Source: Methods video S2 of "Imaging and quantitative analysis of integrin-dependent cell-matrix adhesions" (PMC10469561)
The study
A methods paper on labelling, filming and measuring the adhesions that cells make to the extracellular matrix through integrins, in fixed and living cells.

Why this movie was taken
It is an example of live imaging of focal adhesions. The cells are mouse GE11 cells, which lack their own integrin β1 and were given it back, here probably as the mutant β1 Y795A (wild-type β1 if the file is instead S1). They sit on coverslips coated with fibronectin or another matrix protein. Single panel: mCherry-vinculin, a marker of focal adhesions, in a false-colour scale (black, red, yellow, white with rising intensity). TIRF microscopy with a 63× oil objective; penetration depth 90 nm, so only the cell underside is seen. Stated interval 1 min, total 45 min; the file has 41 frames. No clock or scale bar is visible in the frames supplied.

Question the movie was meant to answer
How do individual vinculin-marked adhesions behave over time in these cells?

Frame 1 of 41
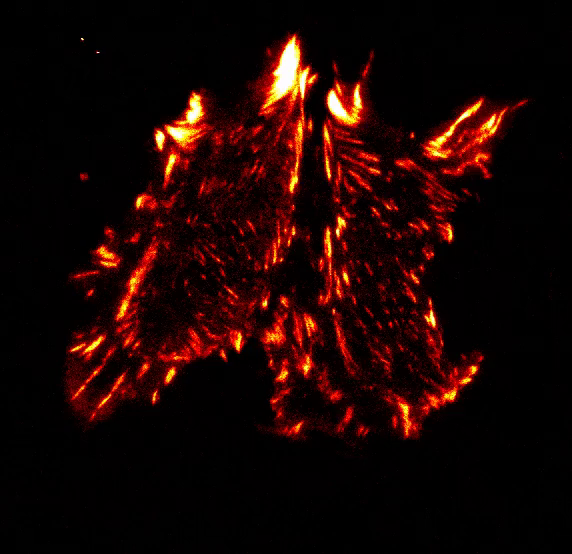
Each cell grips the matrix through integrins. Talin couples their tails to actin, and when myosin pulls on it, talin unfolds and exposes further sites that bind vinculin, which reinforces the link. mCherry-vinculin therefore marks adhesions that are mostly engaged with actin, but its brightness is not a force reading: in other epithelial cells vinculin already joins newborn adhesions with talin under minimal load (PMC8009661). In other cells, adhesions form near the advancing edge, then either dissolve within minutes or lengthen along stress fibres, and slide or disassemble where the cell retracts. If these cells carry β1 Y795A, the change disrupts the tail motif that binds kindlin (PMC8761493), talin's partner in activating integrin. αv integrins may also contribute to adhesion in GE11 cells. The movie asks how long individual adhesions last and where they grow, move or vanish.

At the start, the cells are well spread and already hold many mature adhesions. Two broad territories flank a narrow cleft almost free of vinculin and come together at its lower end, probably two neighbours, although one lobed cell is possible. Vinculin is densest in large plaques at the pointed corners, where tension probably converges; the brightest are saturated, so their true content is unknown. Long adhesions follow the cleft margins, while small, slender ones fill the interior in locally parallel arrays, suggesting alignment with actin bundles. At the left territory's lower corner, diffuse vinculin fills the space around a few long adhesions, perhaps a young protrusion. One frame cannot show which edges advance or retract.

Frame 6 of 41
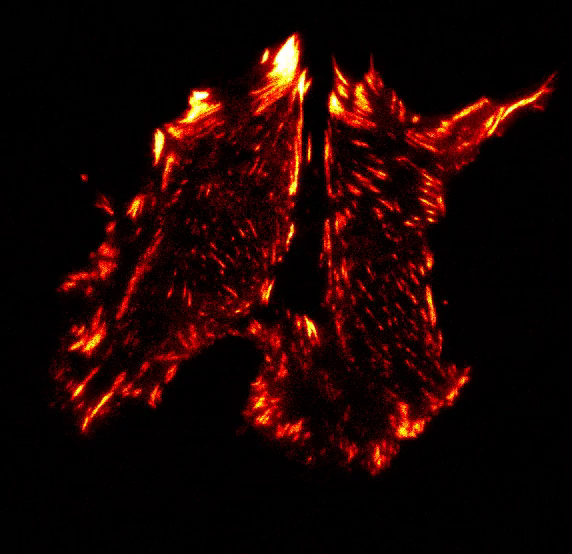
The right-hand territory is advancing by building adhesions under new membrane while dismantling those behind. At its lower lobe, diffuse vinculin first appears in a thin rim beyond the old edge, probably a lamellipodium; over the next few minutes discrete short adhesions fill that zone. Farther back, several older adhesions and the long curved one fade, so vinculin leaves sites that the front has passed, probably as load shifts or the complexes come apart. The upper right arm also lengthens, carrying streak-like adhesions toward its tip, and new adhesions appear between it and the nearby corner, whose compact plaque breaks into slender ones.

The left territory advances too, at its lower corner: the diffuse vinculin present from the start thins out by about four minutes, and small adhesions appear along its outer edge. Turnover is selective here: the large corner plaques persist while the long flank adhesion loses about half its vinculin, and adhesions along the lower concave margin vanish as that edge draws back. If this is Y795A, adhesions can still assemble within minutes, but αv integrins could contribute.

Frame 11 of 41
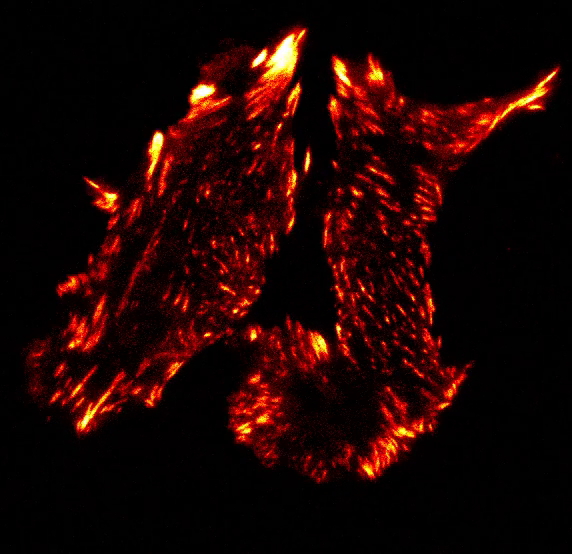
Both cells are releasing the sides facing the cleft while spreading elsewhere. On the right-hand margin, the long upper adhesion thins and loses its vinculin within about three minutes; on the left, the long adhesion lasts longer, then breaks into shorter pieces with a gap near its top. The cleft widens as they go, especially lower down, so adhesion loss and edge retraction are coupled here, though which comes first is unclear. The link between the territories at the cleft's lower end thins to a faint strand. A small adhesion inside the cleft survives and brightens, perhaps still held by a thin strip of membrane and carrying more load.

The lower lobe organises into a fan: short, radial adhesions ring its edge, which spreads toward the left-hand cell, around a centre now nearly cleared of vinculin. The left cell opens a new protrusion between its top plaques, first seen as diffuse vinculin, and its lower corner, already advancing, sends out a second diffuse rim beyond the small adhesions it built earlier. Both are probably lamellipodia before mature adhesions form. The saturated top plaques shrink but persist, so adhesion lifetime varies widely even within one cell.

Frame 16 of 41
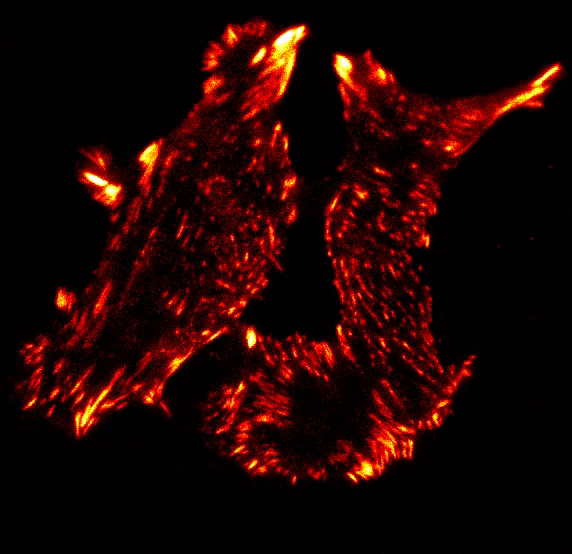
The left cell now turns its two protrusions into anchored edges. At its top and lower corner, the diffuse vinculin zones resolve into short adhesions pointing outward, arising over roughly two to three minutes and supporting the earlier lamellipodium reading. As the upper ring forms, the saturated plaque at its rear flank shrinks and is nearly gone, so even large plaques are not permanent; the corner plaque beside it lasts. Probably the new front adhesions take over the load, or the spreading edge triggers disassembly behind it. On the left flank, a spike-like adhesion brightens to saturation, then sprouts a faint fan of new ones, perhaps a new local protrusion.

Across the upper cleft, both margins pull back and lose adhesions. The isolated cleft adhesion dims throughout while it slides along its own length and toward the left margin; it shifts farthest just before it disappears in the last minute, as if dragged in by the retracting left edge before letting go. The right cell's upper corner plaque brightens over the last minutes, consistent with tension focusing there. The lower lobe keeps advancing toward the left cell: new adhesions form outside its earlier row, whose members lengthen inward, as if maturing under pull.

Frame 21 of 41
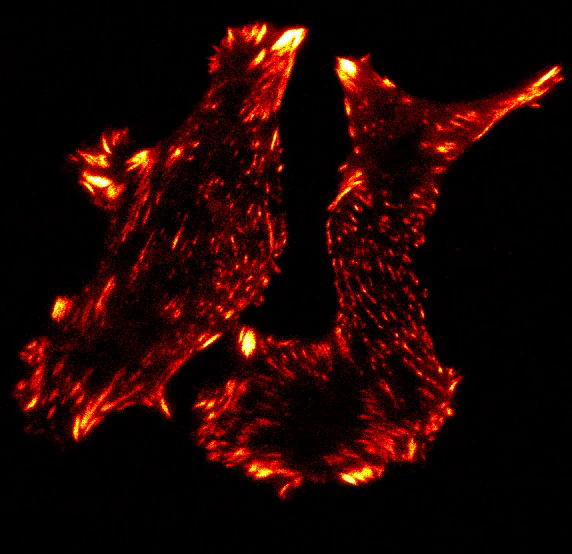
The lower lobe keeps moving its grip outward. Inner radial adhesions dim and break up over about five minutes while those near the rim persist or brighten, so the vinculin-poor centre enlarges. Loss behind a spreading edge thus recurs, probably because older adhesions lose load or are actively disassembled. At the lobe's corner facing the left cell, one adhesion already near saturation keeps widening. It sits where two concave edges meet, so converging tension probably recruits more vinculin there. Opposite it, a narrow adhesion brightens at the tip of the left cell's concave lower margin.

The left-flank spike confirms a new local protrusion: its faint fan matures into several bright, splayed adhesions. By contrast, the left cell's upper ring loses adhesions on its outer side, so newly anchored edges are not always kept.

On the right cell's cleft margin, short adhesions at the waist become long, oblique streaks as the edge above pulls back and its small adhesions thin out. Retraction here probably redirects tension onto the remaining sites, reinforcing some while others let go.

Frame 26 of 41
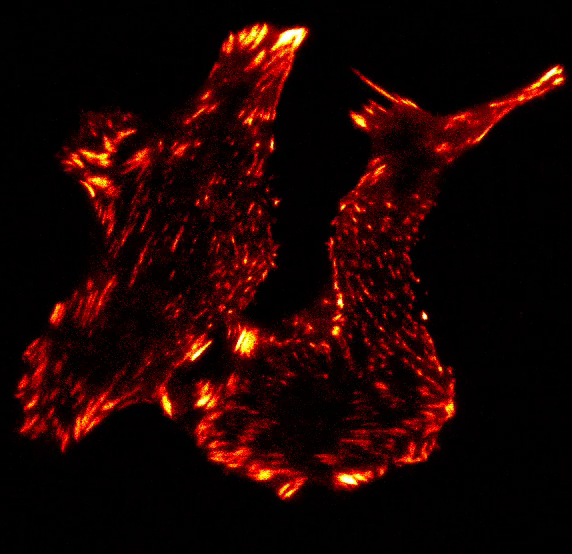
The right cell lets go of its upper corner, and nearby adhesions take over. Its saturated plaque holds for about two minutes while the edge around it draws in, then stretches into a narrow streak and within about two more minutes loses most of its vinculin, leaving a thin strand, probably a retraction fibre. As it weakens, a small adhesion farther down the cleft margin brightens into the new corner. This order supports load passing to the neighbour, although force itself is not measured. At the waist, the oblique streaks shift inward as the edge retreats, suggesting sliding or loss at their outer ends with growth at the inner ones.

The lower lobe opens a new front into the cleft: diffuse vinculin spreads past its concave edge while the short adhesions behind fragment. Its saturated corner adhesion widens into parallel streaks, perhaps on separate actin bundles. Across the gap below, two adhesions on the left cell's concave margin brighten strongly, and in the last minute or two faint vinculin begins to fill the space between that margin and the lobe.

The left-flank fan spreads too, adding small adhesions at its rim as its brightest members dim. At the top, the front adhesions lengthen while the outer side is lost, so only part of that ring matures.

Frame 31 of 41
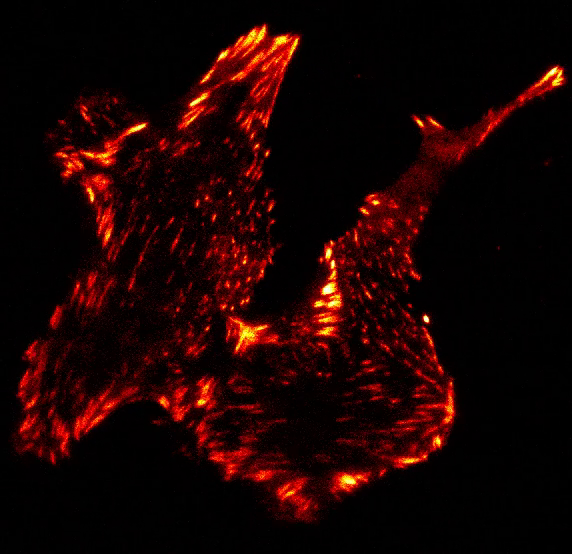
The right cell repeats the load relay and strips down its upper half. The new corner adhesion brightens to saturation over about two minutes, then narrows and is lost within the next two as the edge sweeps past; its neighbour at the arm's base brightens before it goes. The oblique waist streaks also vanish, leaving a narrow neck with diffuse vinculin and few adhesions, so the arm is held mainly by its tip and base, perhaps a forming tail.

Grip instead builds around the cleft. Behind the new front, a row of small spots along the old margin grows into a ladder of bright, short adhesions pointing into the cleft, across the former edge, as if actin now pulls along the new protrusion. The nearby corner adhesion splays into several directions, probably pulled by more than one bundle.

Below that corner, the two territories meet. Diffuse vinculin fills the gap beside the left cell's concave margin within about three minutes and resolves into short adhesions, while the left cell's two bright adhesions there dim, the upper one almost completely. Meeting the other edge, or being overrun by it, may release them, but this single-colour signal cannot show which cell owns the new adhesions. Another front, initially diffuse vinculin, opens at the lobe's lowest tip.

Even the left cell's long-lived top plaque now dims and splits into streaks, while adhesions lengthen along the adjoining edge.

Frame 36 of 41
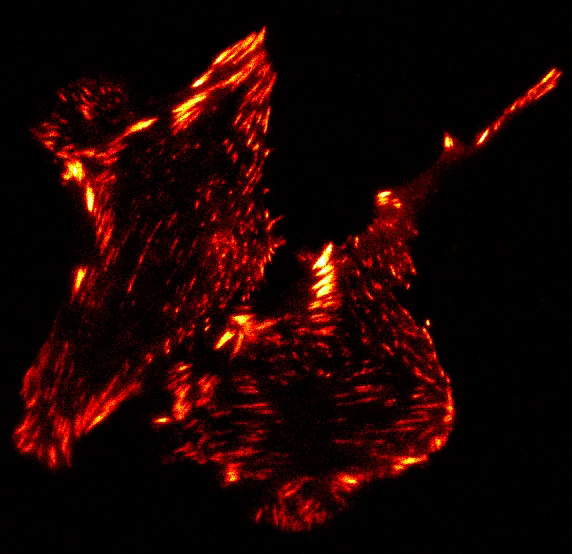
Both cells concentrate grip on fewer sites where edges retreat. The left cell gives up its top plaque's outer corner: its streaks dim and the edge draws in within about three minutes, while adhesions across the same protrusion brighten toward saturation. Its left flank also hollows below the fan, losing many adhesions as one at the bend brightens steadily. This is again consistent with load passing to survivors, though local growth signals could contribute.

The right cell's arm thins toward a strand, supporting the tail reading. Diffuse vinculin drains from its base, probably as membrane and cytoplasm withdraw, while two small adhesions there brighten and the tip narrows without letting go.

Elsewhere, spreading continues. The lobe's lowest front resolves from diffuse vinculin into a fan of fine adhesions as bright plaques behind it break up. The ladder's upper members thicken and saturate, and the splayed corner adhesion extends a bright new streak toward the left cell. Fine spikes on the facing margin are perhaps filopodia.

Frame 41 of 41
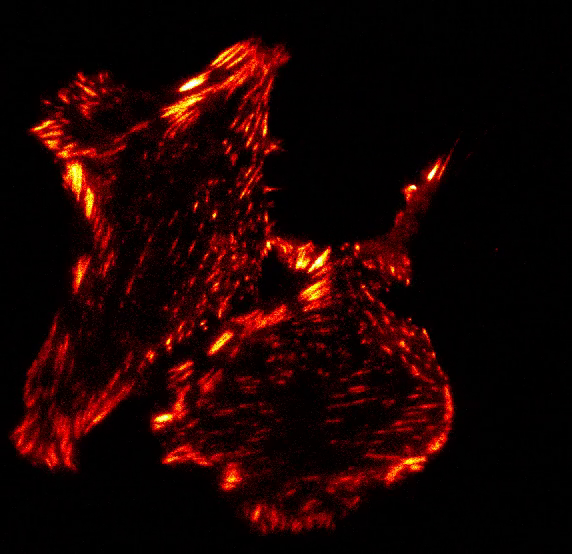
The right cell's tail now lets go, confirming the earlier tail reading. Vinculin leaves the far tip within about two minutes, while adhesions closer to the cell brighten to saturation and slide inward. The outermost of these is lost in the last minute, leaving a faint strand, probably a retraction fibre. Grip thus fails stepwise from the outer end, consistent with each remaining site taking more load.

Across the cleft, the front above the ladder sends a thin strand to the left margin's spikes about two minutes into this interval. Vinculin there then builds into a bright bridge with discrete adhesions, enclosing a vinculin-poor gap; with the meeting lower down, the territories now join on both sides of it. The adhesions probably grip matrix, although vinculin also serves cell-cell junctions. Meanwhile the ladder passes its peak: its second rung and its lowest ones fade while the top rung and a middle pair remain, and the splayed corner trades its bright hub for a broad band along the advancing edge.

The lobe's lowest front keeps new rim adhesions as a plaque behind disappears. The left cell's fan also strengthens its outer adhesions, and its top corner sends out a small protrusion. Over the whole movie, lifetimes range from minutes to most of the recording, varying with edge behaviour.

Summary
Integrins bind the matrix, talin links them to actin, and vinculin reinforces these links, so mCherry-vinculin marks where each cell grips, though not how hard. Times assume 1 min per frame. At 0 min, two well-spread territories, probably neighbouring cells that touch at the cleft's lower end, carry large corner plaques, long adhesions along the cleft and fine interior arrays. By 10 min, the right cell's lower lobe has become a fan of short radial adhesions, and both cells are losing adhesions along the widening cleft. By 20 min, the lobe's vinculin-poor centre has enlarged, and the left cell has built new adhesive protrusions at its top, lower corner and flank. From about 20 to 30 min, the right cell strips adhesions from its upper half, leaving a thin arm held by its tip and base, while a ladder of adhesions forms behind a new front in the cleft. Over about 24 to 30 min, the gap below this front fills, and the left cell's adhesions facing it fade. By 40 min, the arm's far tip has released and the cleft front has bridged to the left cell. The right cell's grip has thus shifted toward its lobe.

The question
The movie answers partly. About half of the area bright with vinculin is vacated within 5–7 min, and after 20 min little more overlaps than expected by chance; sliding counts as loss here, so this is turnover of sites, not lifetime of single adhesions. Individual adhesions have no common lifetime; their fate follows the local edge. New ones emerge from diffuse vinculin within about two to four minutes at advancing edges (frames 1–16 and 27–41), and many fade within minutes once the front passes (frames 11–21). At retracting edges, adhesions often brighten, narrow or slide, then vanish within minutes (frames 11–16, 21–31 and 36–41). Some plaques persist much longer: the core of the left cell's top plaque shrinks within the first 12 frames but holds until about frame 29. Crowded adhesions are hard to track, and saturation hides changes in the brightest. The companion movie turns over more slowly: about 70% of its bright area still overlaps after 10 frames, against about a third here. It shows mainly one arm-bearing cell and may use a different frame interval, and which file is the mutant is unconfirmed, so nothing can be attributed to Y795A. In other β1-null cells given Y795A, less β1 is in its active form, and one epithelial line almost fails to adhere to Matrigel (PMC8761493); the strong adhesion here would then need another integrin such as αv, a different matrix effect, or wild-type β1.

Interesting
1. Retracting edges lose adhesions in sequence, and neighbours often brighten as one fails (frames 21–31, 36–41). Load may pass to survivors. I am moderately confident of the order but not the cause; membrane moving closer to the glass could also brighten them, and in other cells adhesion area and vinculin tension can rise together or oppositely (PMC4491829). Traction microscopy or a vinculin tension sensor, with laser ablation of one adhesion, would test this.

2. The ladder lies across the former cleft edge, not along it (frame 31), and parallel streaks run across the lobe (frames 31–41). Actin may be reorganising as the cell's axis turns. The orientation is clear; the cause is a guess. Imaging F-actin alongside vinculin, with mild myosin inhibition, would test it.

3. The territories meet twice: below the lobe's corner, where the left cell's bright adhesions fade as the gap fills (frames 25–33), and across the cleft, where a thin strand becomes a bright bridge (frames 38–41). Contact may trigger release of the facing adhesions, or one edge may slide under the other; the bridge could be matrix adhesion under overlapping cells or an early junction recruiting vinculin. Confidence is low, because one label cannot assign adhesions to cells, and 90 nm TIRF favours the matrix side. Co-imaging paxillin and a cadherin or α-catenin, with membrane labels in two colours, would separate these.

